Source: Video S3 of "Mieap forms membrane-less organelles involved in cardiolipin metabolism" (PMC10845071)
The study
Mieap (Spata18) is a p53-inducible protein linked to mitochondrial quality control. Expressed from adenovirus, it was earlier reported to form vacuole-like structures. The authors use live confocal imaging of cultured human cells to ask what these structures are and what they contain.

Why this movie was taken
It is part of a screen of mitochondrial markers, apparently several clips joined together. Related figure panels use A549 lung cancer cells given untagged Mieap plus TagRFP-T-Mieap (red). Markers in the screen are EGFP-BNIP3 and EGFP-NIX (mitochondrial proteins), AcGFP1-Mito and DsRed2-Mito (mitochondria-targeted fluorescent proteins) and SYBR Green I (mitochondrial DNA). In the frames seen: DIC top left, Mieap top right, marker (green) bottom left, merge bottom right. Colours may be swapped in a DsRed2-Mito clip, where Mieap probably carries EGFP. Clips labelled Z step through focus, not time; clips labelled T are time-lapse with a printed clock. Scale bar 10 µm.

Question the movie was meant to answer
Where does each mitochondrial marker lie relative to the Mieap signal, through the depth of the cell and over time?

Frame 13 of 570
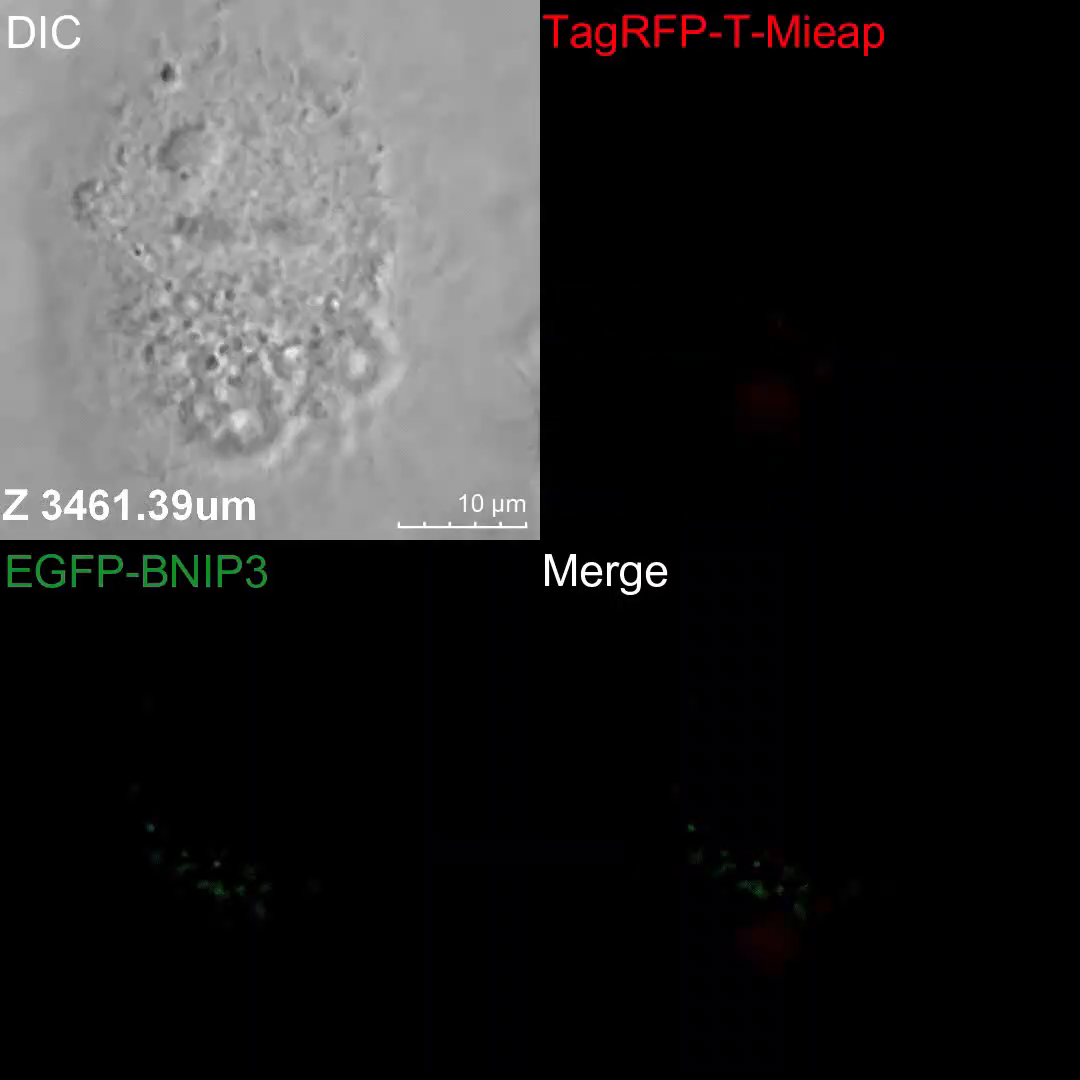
This is a single cultured human cell, probably an A549 lung cancer cell, making Mieap from adenovirus alongside EGFP-BNIP3. BNIP3 normally sits in the mitochondrial outer membrane, where it can recruit the autophagy machinery through LC3-family proteins, so here it reports mitochondrial surface. Mieap is switched on by p53 and linked to mitochondrial quality control, but the nature of its large round bodies is open: they could be membrane-bound vacuoles, protein-rich compartments without a membrane, or structures that take up mitochondria. Each idea predicts a different place for BNIP3: around the body, within it, or excluded from it.

At this depth, Mieap has gathered into one rounded body roughly 4 µm across, with a few much fainter spots nearby. It coincides with a round structure in DIC at the cell's margin, so the body probably differs optically from the surrounding cytoplasm. BNIP3 marks small, separate puncta in the neighbouring granular cytoplasm, probably short or fragmented mitochondria cut by the optical section. They lie beside the Mieap body, with no clear overlap or rim. Both signals are weak, probably because this plane only grazes the structures, so deeper sections must test that separation. The clip steps through focus, so changes in the next frames will map depth, not movement.

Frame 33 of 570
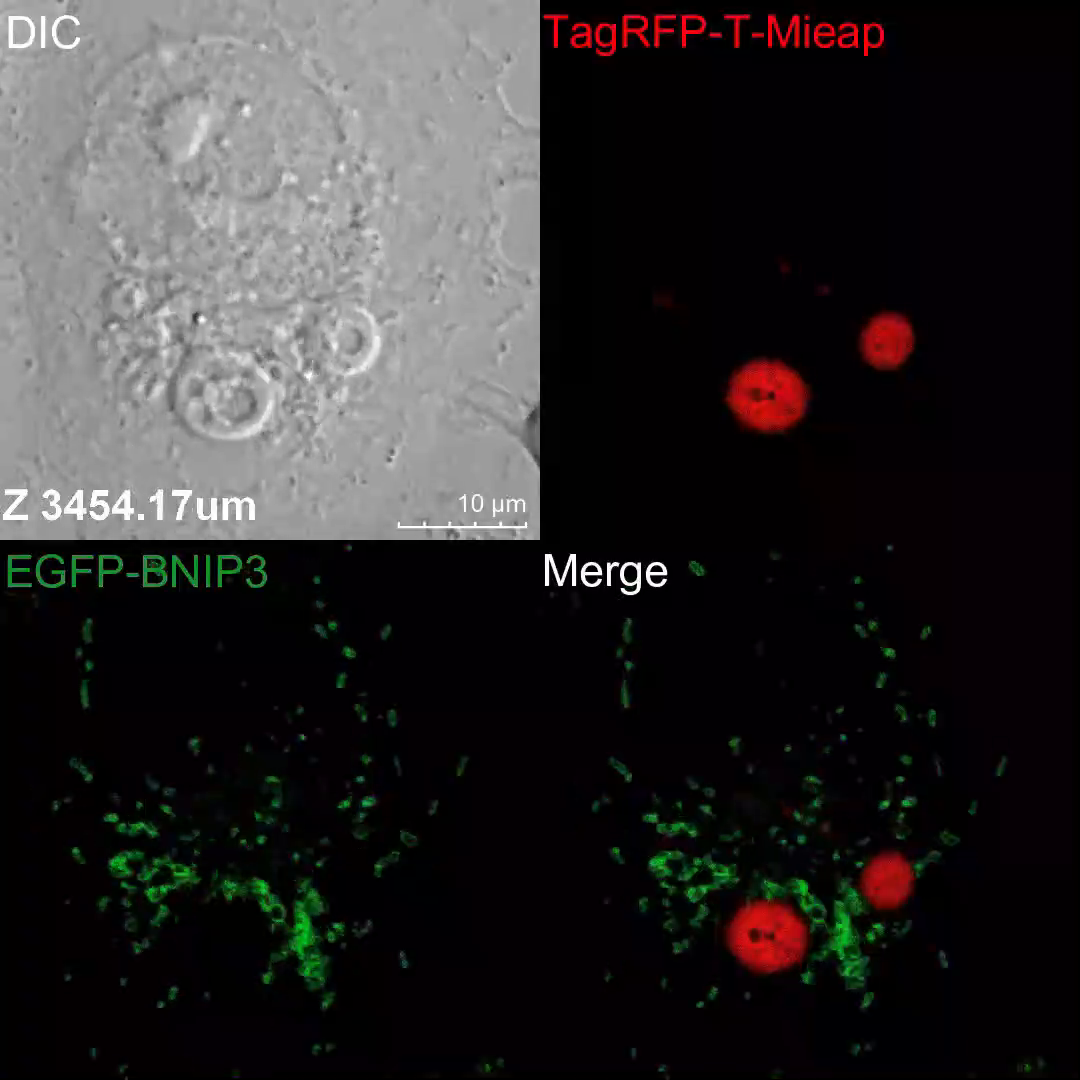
Deeper in the same cell, Mieap fills rounded bodies throughout rather than coating a surface. The largest reaches about 8 µm across at mid-depth, so the earlier 4 µm disc was only its cap. It contains several Mieap-poor round pockets, up to about 3 µm wide, that shrink toward this plane, so at least some are enclosed cavities. This pattern argues against a simple vacuole with Mieap only on its membrane. It fits a protein-rich, perhaps liquid-like condensate with internal subcompartments, though a bounding membrane isn't ruled out.

BNIP3 now outlines short mitochondria as hollow rings and rods, as expected for an outer-membrane protein. They crowd beside the bodies and around the nucleus, but none is evident inside the Mieap phase or its pockets, and no continuous rim forms. Engulfment of whole BNIP3-bearing mitochondria is therefore unlikely here, though material lacking BNIP3 could still be inside. Mitochondria also lie beyond the large body, probably in the spread cell base, so it isn't at the true cell edge, as I had suggested.

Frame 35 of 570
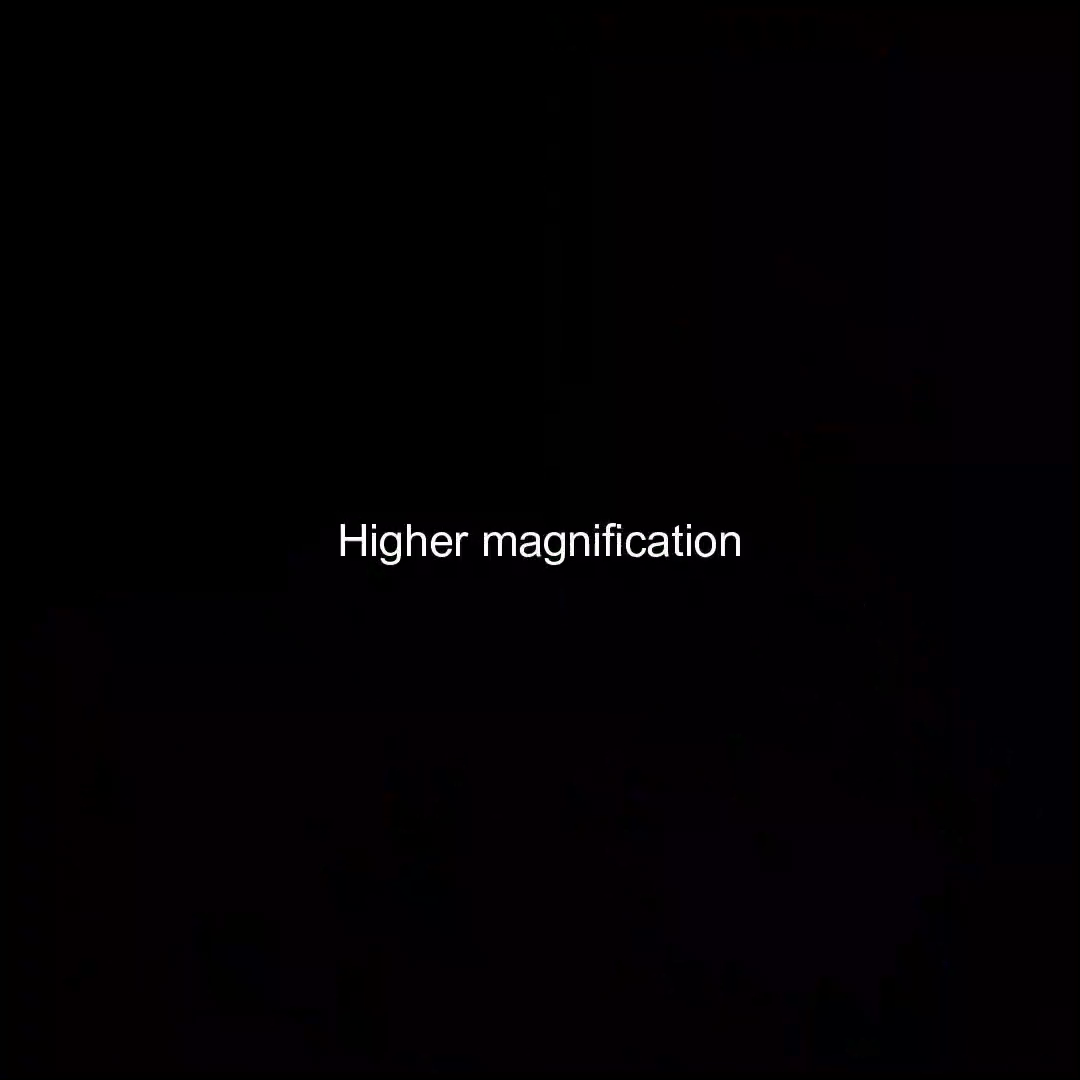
The cell shows no new event here: the focus series ends one optical section (0.19 µm) further on, and a title card introduces a higher-magnification view. In that last section the larger Mieap body is still about 6 µm across, only slightly narrower than before, and it keeps its small Mieap-poor pockets. Mitochondria outlined by BNIP3 are sparser, as expected when the section passes out of the mitochondrial layer, but they still lie beside the bodies with no evident signal inside.

Because the Mieap bodies haven't closed off, their far pole is unsampled, so the exclusion of BNIP3 is shown for most of their depth rather than all of it. The closer view should test two possibilities that are hard to judge at this scale: a faint or patchy BNIP3 layer at the body's surface, which would suggest contact with mitochondrial membrane, and weak BNIP3 inside the pockets, which would suggest that mitochondrial material enters them.

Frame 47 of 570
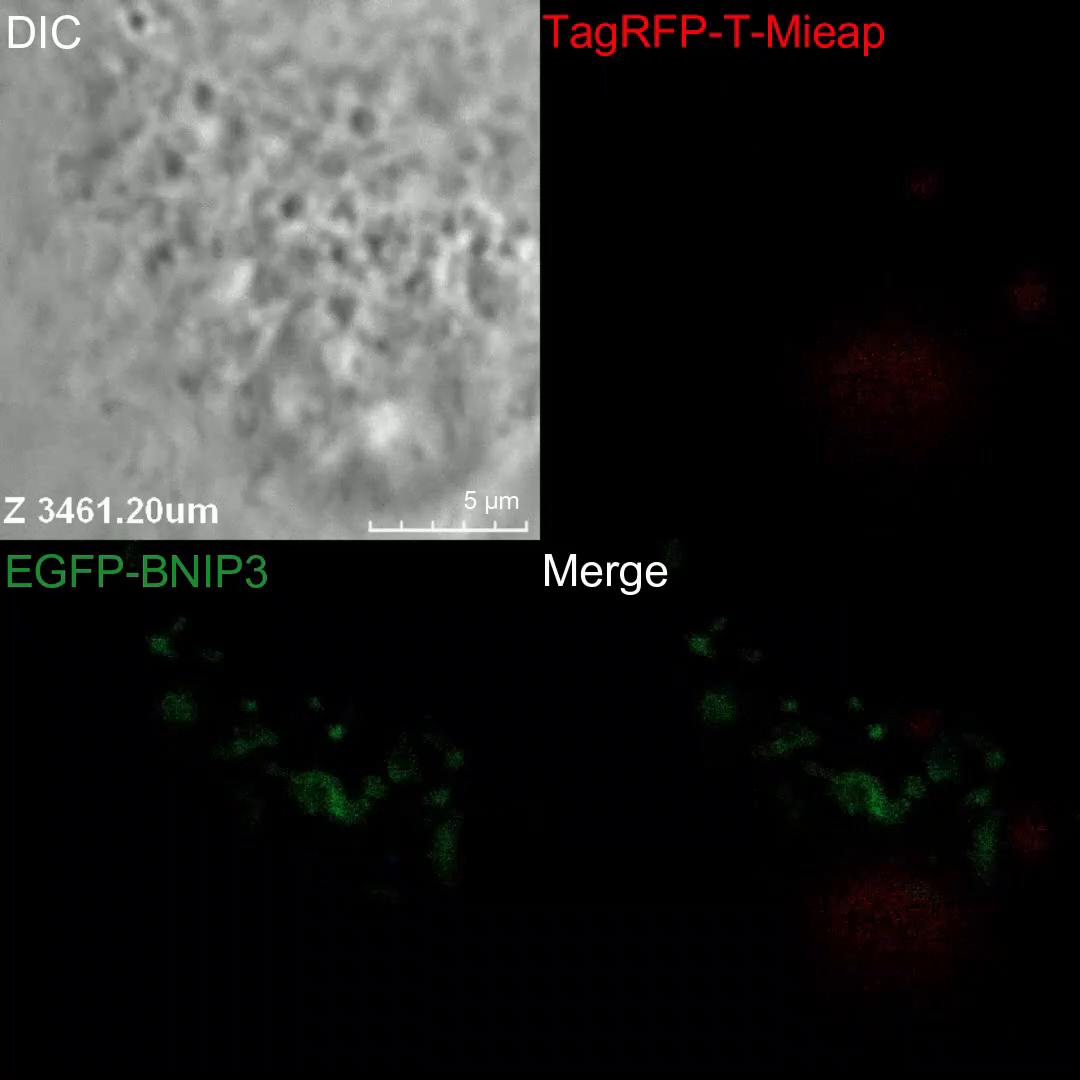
The cell keeps its Mieap and BNIP3 in neighbouring but largely separate places at this depth, now viewed at higher magnification. This is an enlargement of the focus series already seen, through the same planes of the same cell, so its weak signal reflects a plane near the end of the structures rather than loss of protein. It gives a closer look, not a second, independent test.

Mieap forms a diffuse disc about 4 µm across, with no brighter rim, and two spots of about 1 µm. DIC, which sections depth less sharply, shows a rounded outline nearer 8 µm at the same site, as expected if this plane cuts only the body's cap. BNIP3-bearing mitochondria appear as small puncta and larger curved patches, which may be mitochondria cut obliquely or clustered together. Most lie 1 µm or more from the large body, though one elongated mitochondrion sits close to a small Mieap spot.

A barely detectable BNIP3 patch overlaps the large body's margin. It could be surface contact, out-of-focus mitochondrial signal or noise, so deeper sections must decide.

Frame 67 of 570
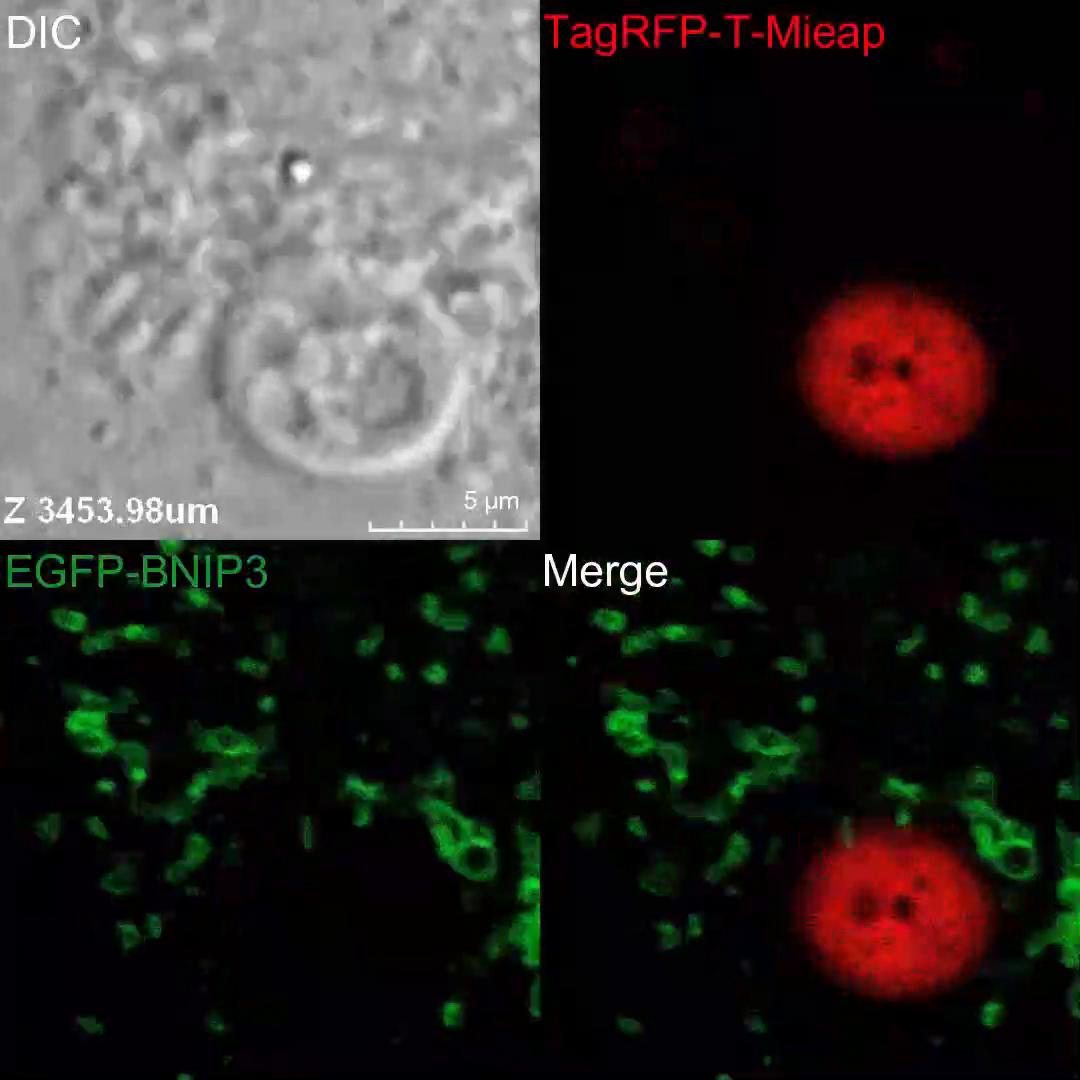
The large Mieap body is a rounded, protein-filled compartment with closed cavities inside it, and BNIP3-bearing mitochondria stay outside. Over about 7 µm of depth it widens from a faint cap to about 8 µm, then narrows to about 6 µm here, where two small pockets are still open and its far pole is not reached. Its largest Mieap-poor pocket opens to about 3 µm and closes again within that depth, so it is an enclosed, roughly round droplet rather than a channel to the cytoplasm. Two smaller bodies each contain a single central pocket. Such rounded inner and outer boundaries suggest surface tension between immiscible phases, though a membrane could also shape them and only dynamics can test fluidity.

Enlarged, these planes still show no BNIP3 in the Mieap phase or the pockets, so BNIP3-bearing mitochondrial membrane probably doesn't enter them; other mitochondrial contents remain possible. Mitochondria press against parts of the body's surface and briefly overlap the slope of its cap, but never form a continuous coat, so the faint marginal patch was probably a neighbouring mitochondrion. Contact may be functional, or merely crowding.

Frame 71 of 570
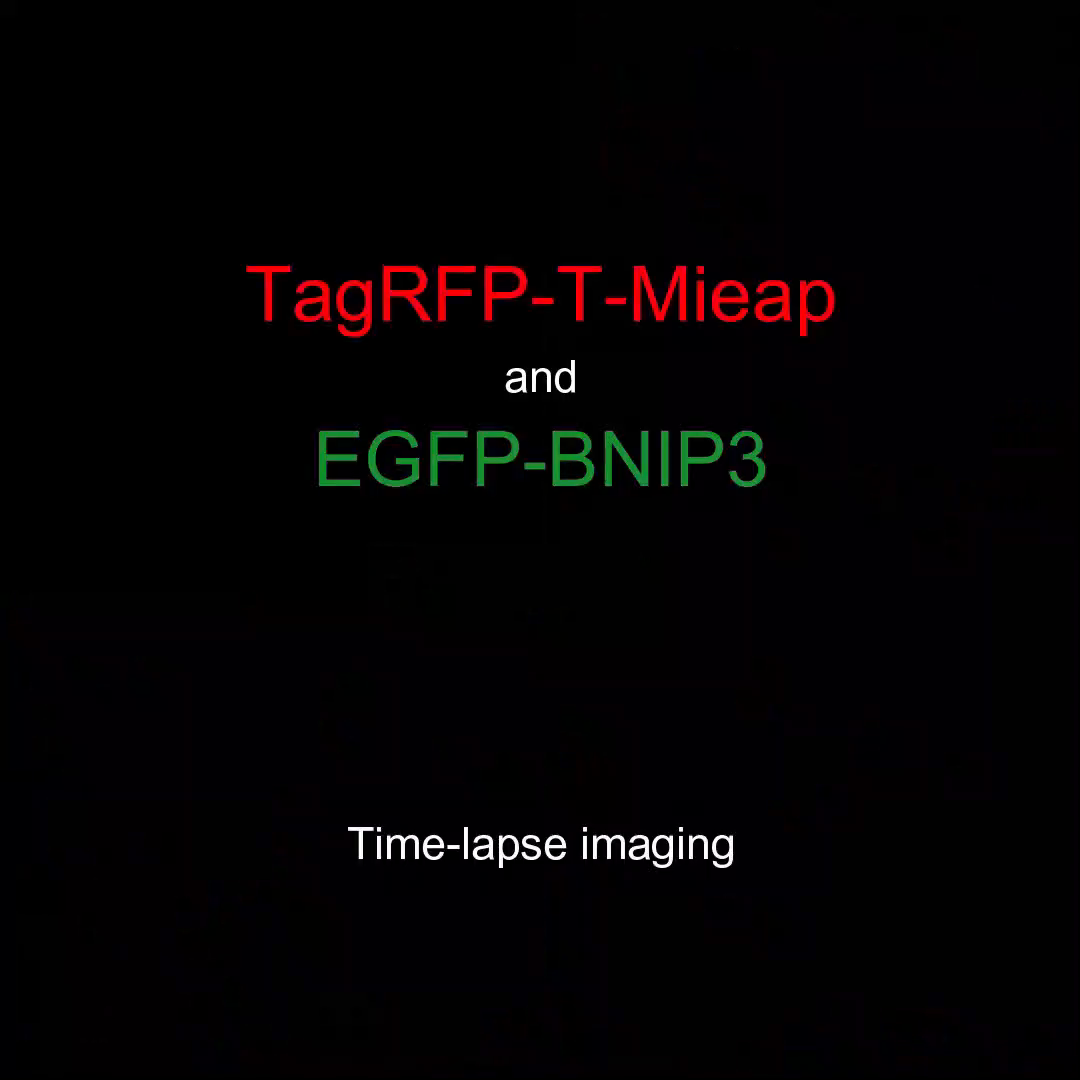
The cell shows no new event here: the close-up focus series has ended and a title card announces time-lapse imaging of the same pair, Mieap and BNIP3.

The depth series showed where BNIP3-bearing mitochondria lie, but not whether that separation lasts. Time can now test it. If Mieap forms a liquid-like phase, its pockets may drift, merge or change shape, and touching bodies may fuse and round up; a stiffer or gel-like body would keep its pattern. Mitochondria that merely crowd the surface should come and go, whereas tethered ones should stay in contact. Brief or rare entry of BNIP3-bearing mitochondria, which a single stack could miss, would also become visible.

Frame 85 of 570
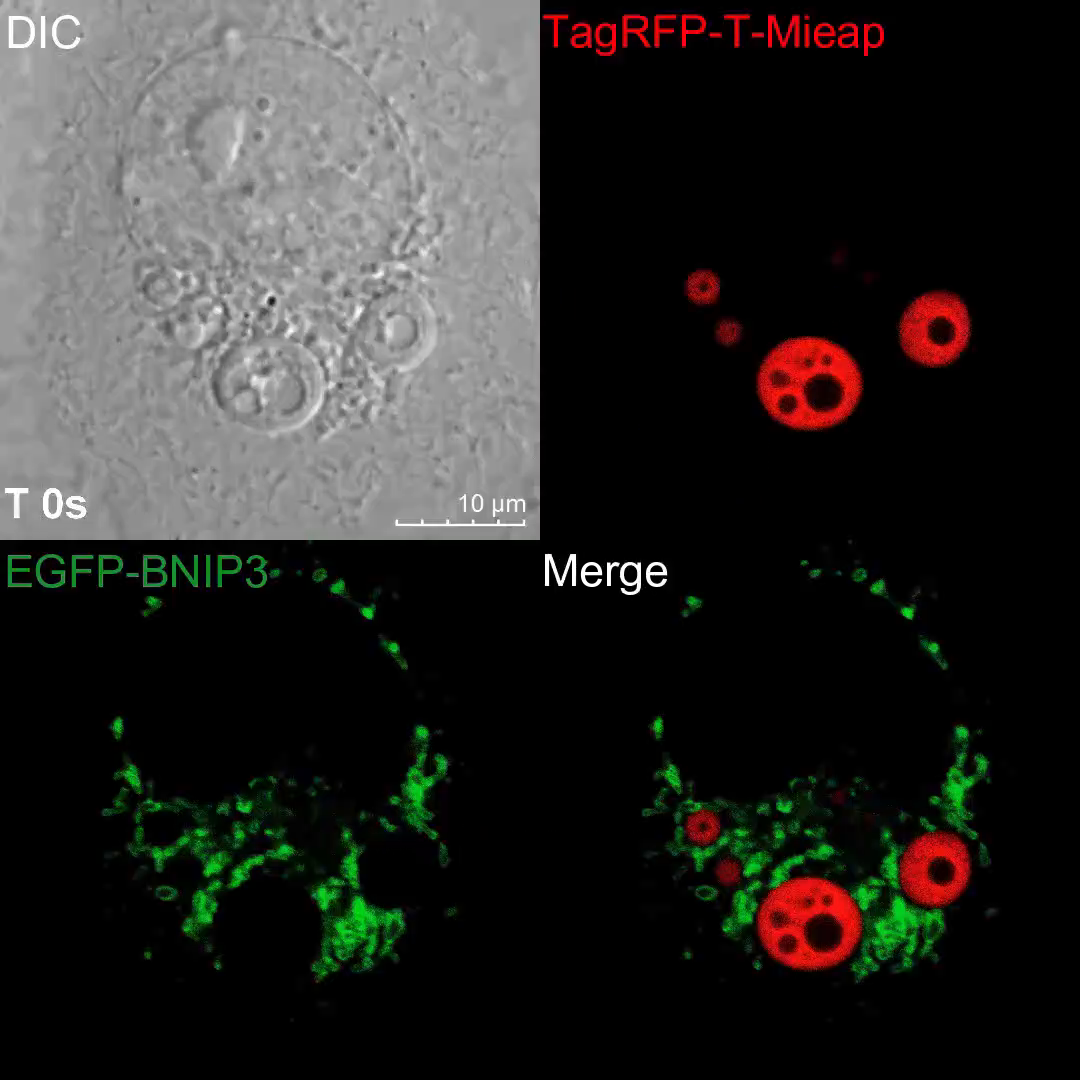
The cell starts its time-lapse (T 0 s) with the arrangement the depth series predicted, so this is a baseline and no dynamics can be read yet. It is probably the same cell. Mieap fills one body about 8 µm wide holding about five separate round pockets, another of about 5 µm with a single pocket, and two smaller ones, all beside the nucleus. The larger pockets also stand out in DIC, so they probably differ in composition from the Mieap phase rather than merely lacking the tag.

BNIP3-bearing mitochondria, many seen as hollow outlines, pack the cytoplasm between the bodies and the nucleus, but BNIP3 is undetectable in the Mieap phase and its pockets. They curve along the large body's nuclear side and cluster between the two largest bodies, leaving its outer face almost bare. This uneven contact fits crowding in the perinuclear cytoplasm better than general attraction to the surface, though local tethering remains possible.

